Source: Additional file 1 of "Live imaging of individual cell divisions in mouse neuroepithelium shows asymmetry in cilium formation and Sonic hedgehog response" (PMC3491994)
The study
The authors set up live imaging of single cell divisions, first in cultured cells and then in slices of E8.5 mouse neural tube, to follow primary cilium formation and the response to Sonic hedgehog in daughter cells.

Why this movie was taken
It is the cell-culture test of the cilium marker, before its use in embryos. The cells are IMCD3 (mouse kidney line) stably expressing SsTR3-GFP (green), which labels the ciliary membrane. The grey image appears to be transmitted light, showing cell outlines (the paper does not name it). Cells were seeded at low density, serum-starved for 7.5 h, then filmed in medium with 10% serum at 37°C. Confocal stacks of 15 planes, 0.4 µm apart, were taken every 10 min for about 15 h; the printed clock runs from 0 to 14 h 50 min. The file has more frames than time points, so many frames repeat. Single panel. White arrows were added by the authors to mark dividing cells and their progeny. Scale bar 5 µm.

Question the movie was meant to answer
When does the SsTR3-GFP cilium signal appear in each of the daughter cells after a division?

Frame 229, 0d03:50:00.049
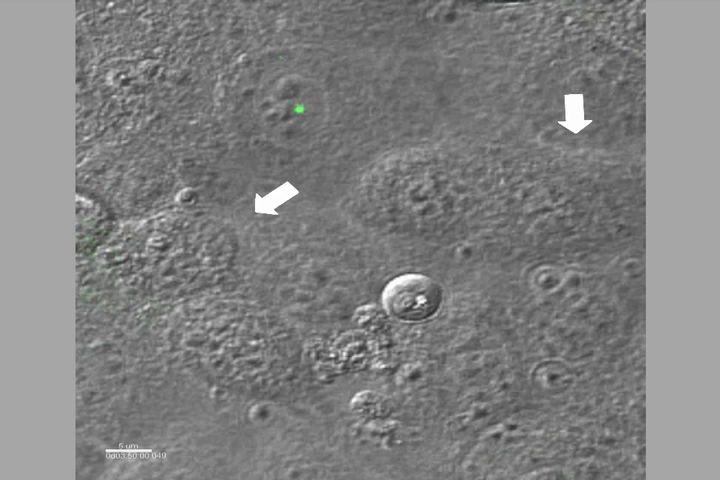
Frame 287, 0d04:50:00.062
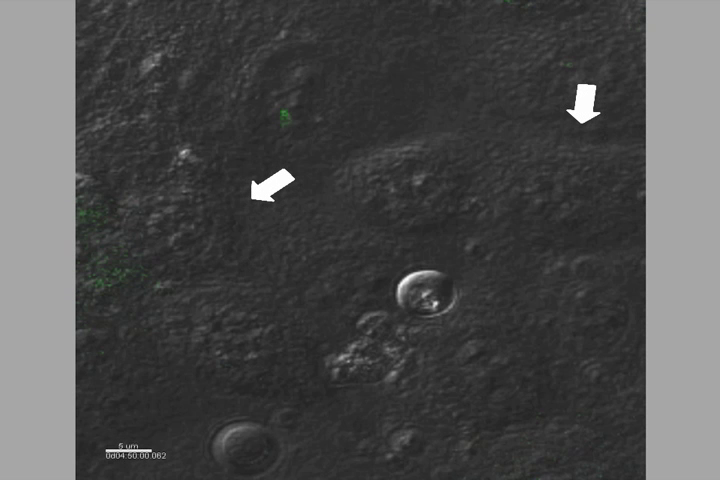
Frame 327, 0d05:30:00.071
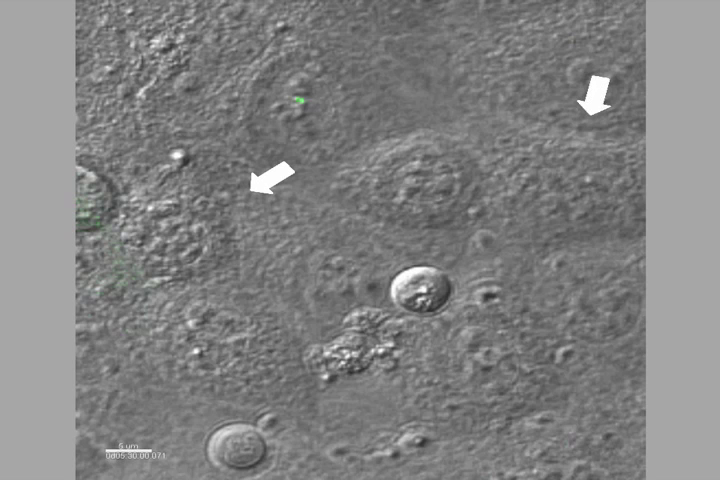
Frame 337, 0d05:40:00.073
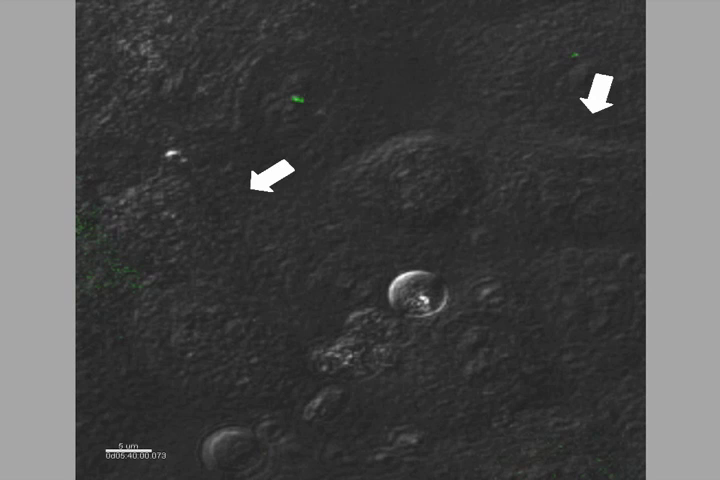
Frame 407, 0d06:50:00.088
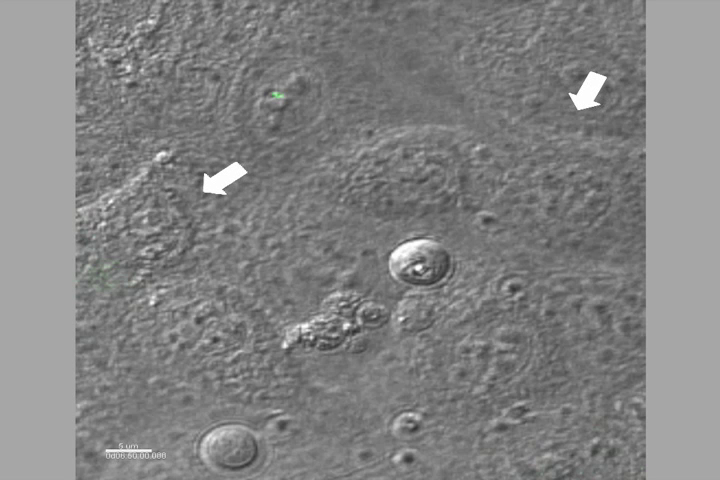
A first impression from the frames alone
Neighbouring cells in one serum-containing dish make opposite ciliary transitions in the same hours. The undivided neighbour's SsTR3-GFP cilium dims between 3 h 50 and 5 h 30 min, fades stepwise and is last detected at 10 h 40 min, with no visible rounding or division. In the same medium and optical field, one first-pair daughter gains unbroken signal from 10 h, and both second-pair daughters follow. Serum is known to promote cilium disassembly, so bulk medium alone does not predict both outcomes. Inference: cell-cycle position decides. The neighbour may be resorbing its cilium or exporting receptor as it leaves quiescence, while the daughters load receptor in early G1. Bleaching can explain the loss but not the gains. The gradual course also does not look like one shedding event.

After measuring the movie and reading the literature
Undivided cell's cilium fades while daughters' cilia appear
In one dish given serum, the glowing cilium of one undivided kidney cell faded away around the time that cilia appeared in newly divided neighbours, but bleaching and focus changes could explain much of the fading and the behaviour is already known.

The tests that would settle the cause (serum-free dish, light doses, axoneme stain, cell-cycle reporter) do not exist here, and the count is one neighbour in one movie.

The primary cilium is normally dismantled as a resting cell re-enters the cycle and rebuilt after division. The first reader saw both directions in one dish, and the pixels agree. In 90 time points, the undivided cell's SsTR3-GFP falls from about 16,000 units in the first hour to 4,300 at 7 h 50, 1,100 at 8 h and about 200 at 10 h; it is last detected at 10 h 40. No rounding was seen in sampled frames, and the nucleus is clear until about 13 h 40. One daughter's cilium appears at 10 h and brightens at 0.26 per hour; signals in the second pair follow from about 11.8 h. The changes are closer to sequential than simultaneous.

Why the neighbour fades is open. Its green is saturated early, hiding the true start. Dark-frame measurements, free of the worst display masking, give -0.24 per hour to 7.9 h. Brightness halves while apparent length barely changes, as bleaching or receptor export would predict. Membranes at the left edge fade too, though cell movement confounds them. Most telling, sharp falls at 8.0, 8.33 and 8.83 h occur in both the neighbour and those membranes, so the terminal loss is partly a shared optical effect. A texture measure did not confirm a focus jump. A second unmarked cilium is rarely seen after 8 h (3 of 17 points against 16 of 31 before), but was also absent before 2.7 h, so it decides little. On the other side, the fit favours a delayed rather than plain exponential decay, and the daughter's rise shows that GFP detection did not fail across the field.

Biology makes real loss likely anyway. In this same line and marker, serum halves the ciliated fraction in 6 h, with heterogeneous gradual, instant and combined losses, while starved controls retain cilia (PMC6699714). Sisters and neighbours differ in ciliation timing in FUCCI-cilium cells (PMC6251972). I give 50% to real loss contributing substantially, 30% to bleaching and 15% to optical change as main cause. Cell-cycle position as the deciding factor is inference only.

The source paper reports the daughters and their asynchrony in 14 of 15 divisions (Figure 2), not the neighbour. Movies S3 and S5 cannot test it. What remains new is a single juxtaposition that known asynchrony already predicts.

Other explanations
1) Photobleaching of an old receptor pool, daughters filled from less bleached or new receptor: main cause, about 30%. For: steady decline near -0.24/h in dark frames, dimming with little shortening to 8 h, left-edge green falling -0.36/h over 1.3-7.9 h. Against: left-edge green is confounded by moving and dividing cells; second cilium shows no steady decay; daughter rises at +0.26/h; published imaging without serum kept cilia, though on another microscope and judged by length. 
2) Focus, depth or other common optical change: main cause about 15%, likely contributor after 7 h 50. For: at 8 h the neighbour falls fourfold (2nd largest of 59 steps), left-edge green falls from 4,973 to 304 (largest of 52 steps) and the second cilium is undetected; both measured signals also drop at 8.33 and 8.83 h; partial rebound. DIC appearance changes by about 8 h 20. Against: decline began hours earlier, a DIC texture measure gave no clean step, daughters become visible afterwards. 
3) Grey display level hiding green: under 5%; dark frames alone give the same fall. 
4) Shedding in one step: under 5% alone; gradual then rapid loss is possible but the 8 h step is shared by other structures.

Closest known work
Nearest: PMC6699714 (opened, passages). Same IMCD3 SSTR3::GFP cells, serum stimulation and single-cell live imaging; heterogeneous, asynchronous cilium loss, including gradual loss and axonemes lacking SSTR3. Differs: 24 h starvation, 90 s sampling, basal-body marker, serum-free controls, loss not compared with ciliating daughters. 
PMC6251972 (opened, passages): ARL13B-FUCCI 3T3 cells; cilia can form from early G1 to mid S/G2/M, are lost about 65 min before cytokinesis, and one sister lags. Differs: other line and marker; its cycling cells would not predict loss 3-4 h or more before any division. 
PMC3491994 (source, opened): daughter gains only. 
Left as new: only the side-by-side juxtaposition in one field, n = 1 neighbour, which follows from the known asynchrony.

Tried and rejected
Decay shape: delayed-exponential and sigmoid fits beat a plain exponential, which goes against simple bleaching, but early saturation makes this indecisive. Grey masking: rejected with dark frames. Left-edge membranes as a bleaching control: confounded by movement and division. Second cilium as a bleaching control: too intermittent, undetected before 2.7 h, no steady decay. DIC texture as a focus measure: no clean step at 8 h, against a simple focus jump. Shared drops: found at 8.0, 8.33 and 8.83 h, against reading the terminal loss as cell-specific.

